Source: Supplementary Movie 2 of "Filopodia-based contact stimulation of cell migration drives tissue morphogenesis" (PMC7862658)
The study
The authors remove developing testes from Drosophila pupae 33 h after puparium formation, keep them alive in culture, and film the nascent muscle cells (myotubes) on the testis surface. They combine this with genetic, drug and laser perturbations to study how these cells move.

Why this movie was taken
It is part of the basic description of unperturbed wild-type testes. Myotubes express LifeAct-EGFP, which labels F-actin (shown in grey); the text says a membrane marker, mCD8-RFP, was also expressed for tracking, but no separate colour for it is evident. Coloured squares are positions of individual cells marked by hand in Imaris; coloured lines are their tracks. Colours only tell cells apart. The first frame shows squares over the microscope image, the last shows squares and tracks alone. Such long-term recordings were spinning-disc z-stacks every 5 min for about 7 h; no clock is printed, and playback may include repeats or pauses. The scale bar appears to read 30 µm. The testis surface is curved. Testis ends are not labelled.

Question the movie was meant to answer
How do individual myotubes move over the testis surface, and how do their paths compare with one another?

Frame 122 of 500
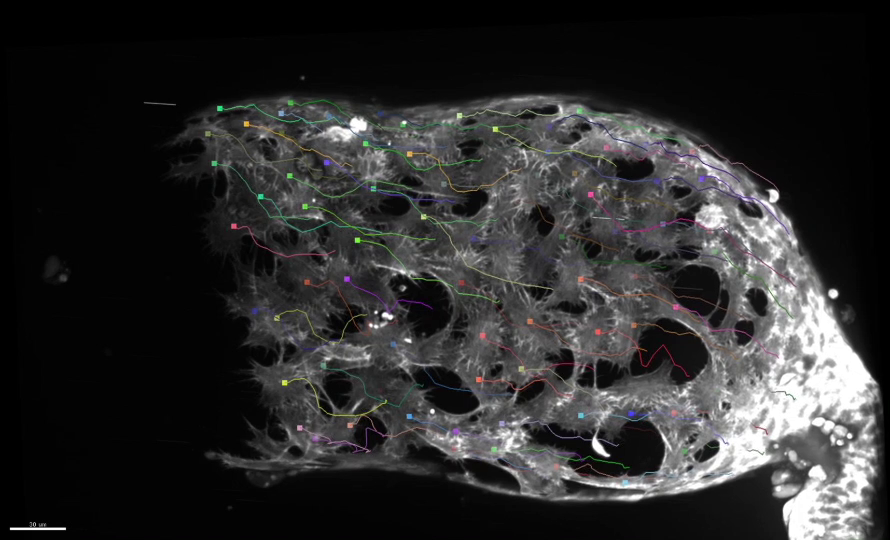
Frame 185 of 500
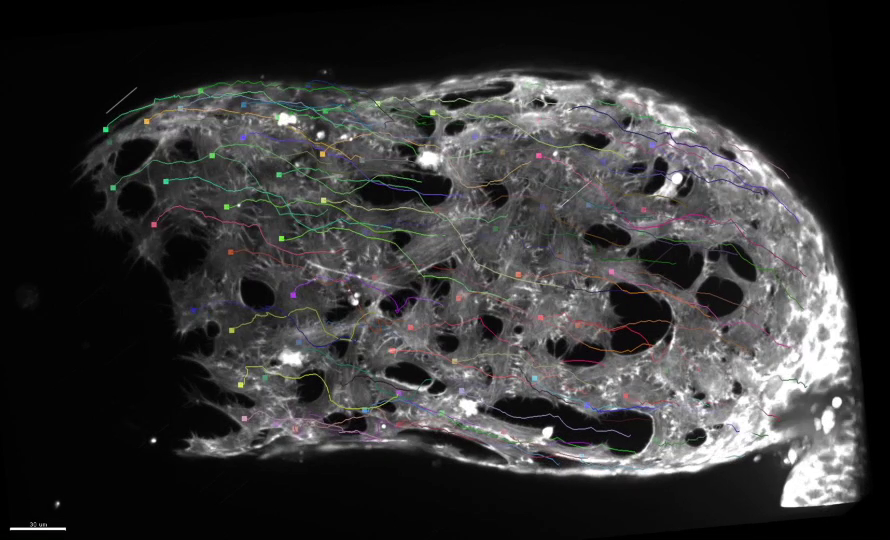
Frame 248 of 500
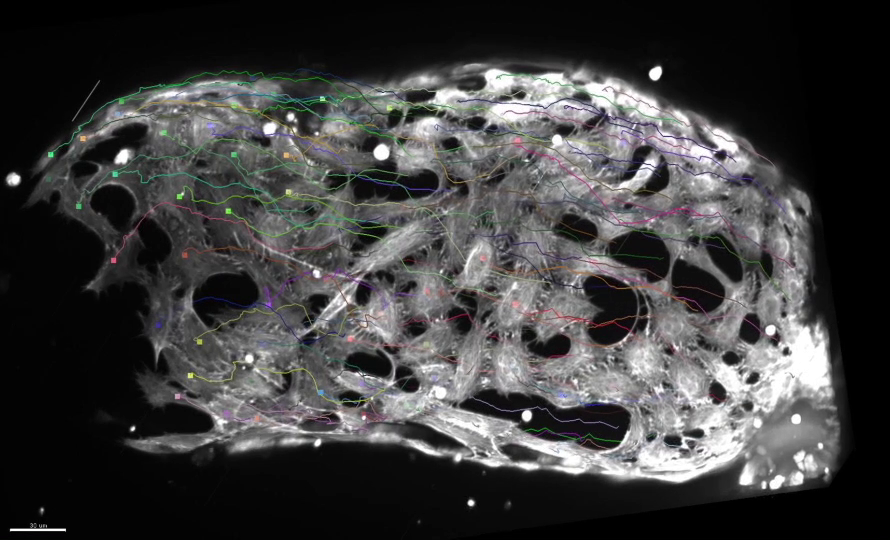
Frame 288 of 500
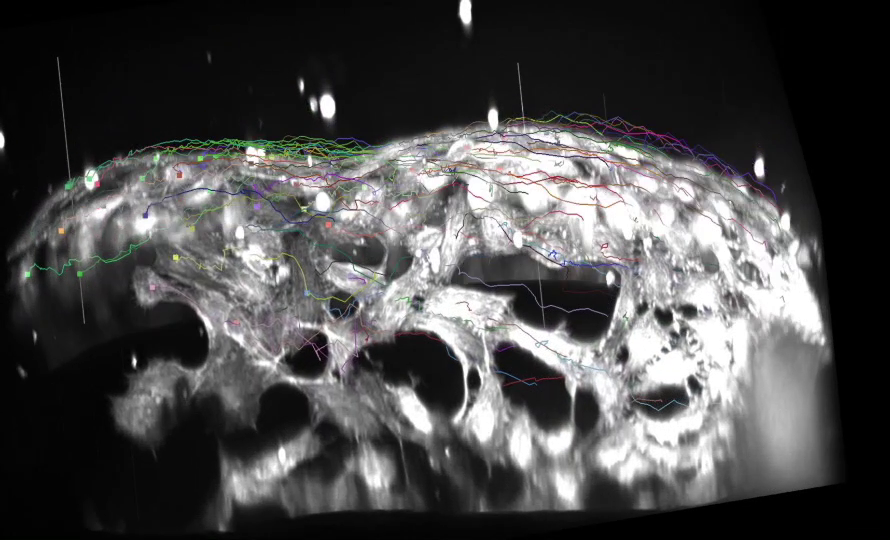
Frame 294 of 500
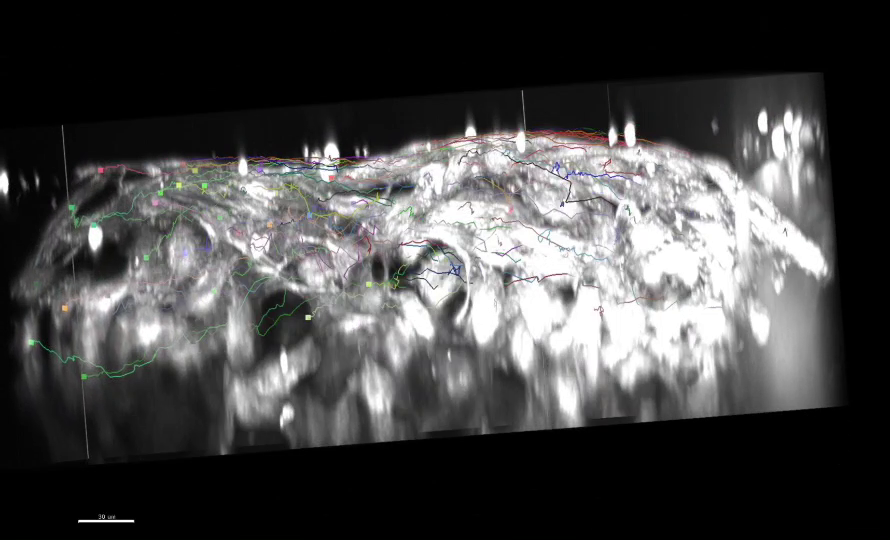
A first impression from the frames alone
Lower-front cells stall despite free space, where the sheet behind them is gap-rich. Seen: upper leaders continue to the end, while lower-front cells travel less, dither and end in small knots although unoccupied surface lies ahead. The tilted views show large gaps and narrow bridges through the lower flank behind this slow front. Free space alone is therefore insufficient for advance. Inference: cells may need contact or pressure from followers, or stretched bridges may hold the lower front back. Uneven matrix and foreshortening are alternatives. Holes also lie close behind the upper leaders, so the correlation is imperfect.

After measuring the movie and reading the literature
One side of the muscle front lags
On one fly testis, tracked cells on one side of the advancing muscle front travelled about a third less far than cells on the other side; both sides slowed late, and whether holes behind the front matter could not be decided.

The first reader saw the lower side of a migrating muscle sheet fall behind although free surface lay ahead, and suggested that holes behind it deprive it of neighbours or hold it back. The lag is real in this testis. What causes it cannot be told here: surface speeds were not unrolled, contact was not measured, and only one testis is tracked.

After removing the camera motion, all 6 upper leaders I followed moved further along the organ (226-324 pixels) than all 4 lower-front cells (163-199). Rotation about the long axis does not shorten axial movement, and upper leaders also dive in depth, so projection alone is unlikely to explain this.

The stall is only partly right. All 10 cells slow. In frames 480-500 upper cells advance 30, 12, 12, 5, 2 and 7 pixels, lower ones 2, -4, 3 and 1, so the upper side still creeps further and one leader clearly continues. But a fifth lower cell moves about 53 pixels in frames 460-500, read by eye, knots lie all over the sheet, and after frame 185 the two outlines advance alike, 59 and 61 pixels. The lower outline began 47 pixels behind. In a fixed view of what looks like the same testis the lagging side is actually ahead in 3 of 4 intervals, the other side gaining mainly at 100-200 minutes.

The evidence on holes is mixed. The lower side is gap-richer in 5 of 9 frames, overlapping the period of growing deficit, which suits the proposal; later the order reverses, with 12% gap behind upper leaders against 2%. Tilted views show large holes on the far lower flank. Across eight front columns and four intervals, 7 of 8 correlations between gap and later advance are negative but none is significant. Holes may also result from movement rather than cause it.

The paper supplies the general idea. Isolated myotubes lose direction until contacted. Yet N-cadherin knock-down, with more gaps, leaves distance unchanged, and Rok inhibitor enlarges gaps without a significant loss of distance against its control. Fig. 1f' shows the uneven tracks without comment. In fish keratocytes, detached followers did not significantly slow leaders.

I read this as uneven advance plus late slowing. That part is seen; every mechanism remains untested, and the claim covers this one testis only.

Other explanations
1. Lack of follower contact behind the lower front (about 13%). For: ablated single cells (N = 5 in the paper) lose direction and regain it on contact; lower side gap-richer in 5 of 9 frames, during the main deficit; 7 of 8 column correlations negative. Against: 0 of 8 significant; in Movie 12 at 0-100 min the gap-richer side advances more, 84 vs 58 px; N-cad RNAi has more gaps with unchanged x-distance. Gaps could also be a result of motion.

2. Stretched bridges hold it back (about 10%). For: narrow bridges; sqh RNAi and blebbistatin reduce distance, and sqh RNAi shows larger gaps. Against: Y-27632 greatly enlarges gaps with distance not significantly below DMSO (Fig. 7h,i); no tension or recoil measured.

3. Geometry or drift as sole cause (about 7%). Rotation about the long axis leaves axial distance unchanged, upper leaders also dive in depth, and the track camera motion was removed. No 3D reconstruction.

4. Uneven substrate (about 5%): untested.

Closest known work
Nearest: PMC7862658 (source, opened). Same cells: contact needed for directional movement, gaps and distance measured as whole-testis values. Left as new: only an unplotted side-to-side difference in one testis, with no established link to gaps.
PMC8918985 (opened): fish keratocyte leaders with substrate-detached followers and bridges; speed difference not significant. Same question, different cells.
PMC5769643 (opened, selected passages): testis myotube migration, holes after N-cadherin or myosin loss; no flank comparison there.
PMC11898445, PMC4725342: search hits only, not opened.

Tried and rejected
Three linkers failed on crowded trails; the fourth served most front cells, several lower tracks stayed broken. Raw screen positions rejected because the camera moves. Gap segmentation is flat, foreshortens the far flank and misses some late base holes. N-cad front heights of a check discarded as likely contaminated by label text. My earlier reading, that the stall is fully shared and holes point the other way, was narrowed after recounting: track 3 had been left out of the late lists, and the wider gap window and early frames favour the first reader. Column correlations found nothing significant, with only 8 columns and no positive control.

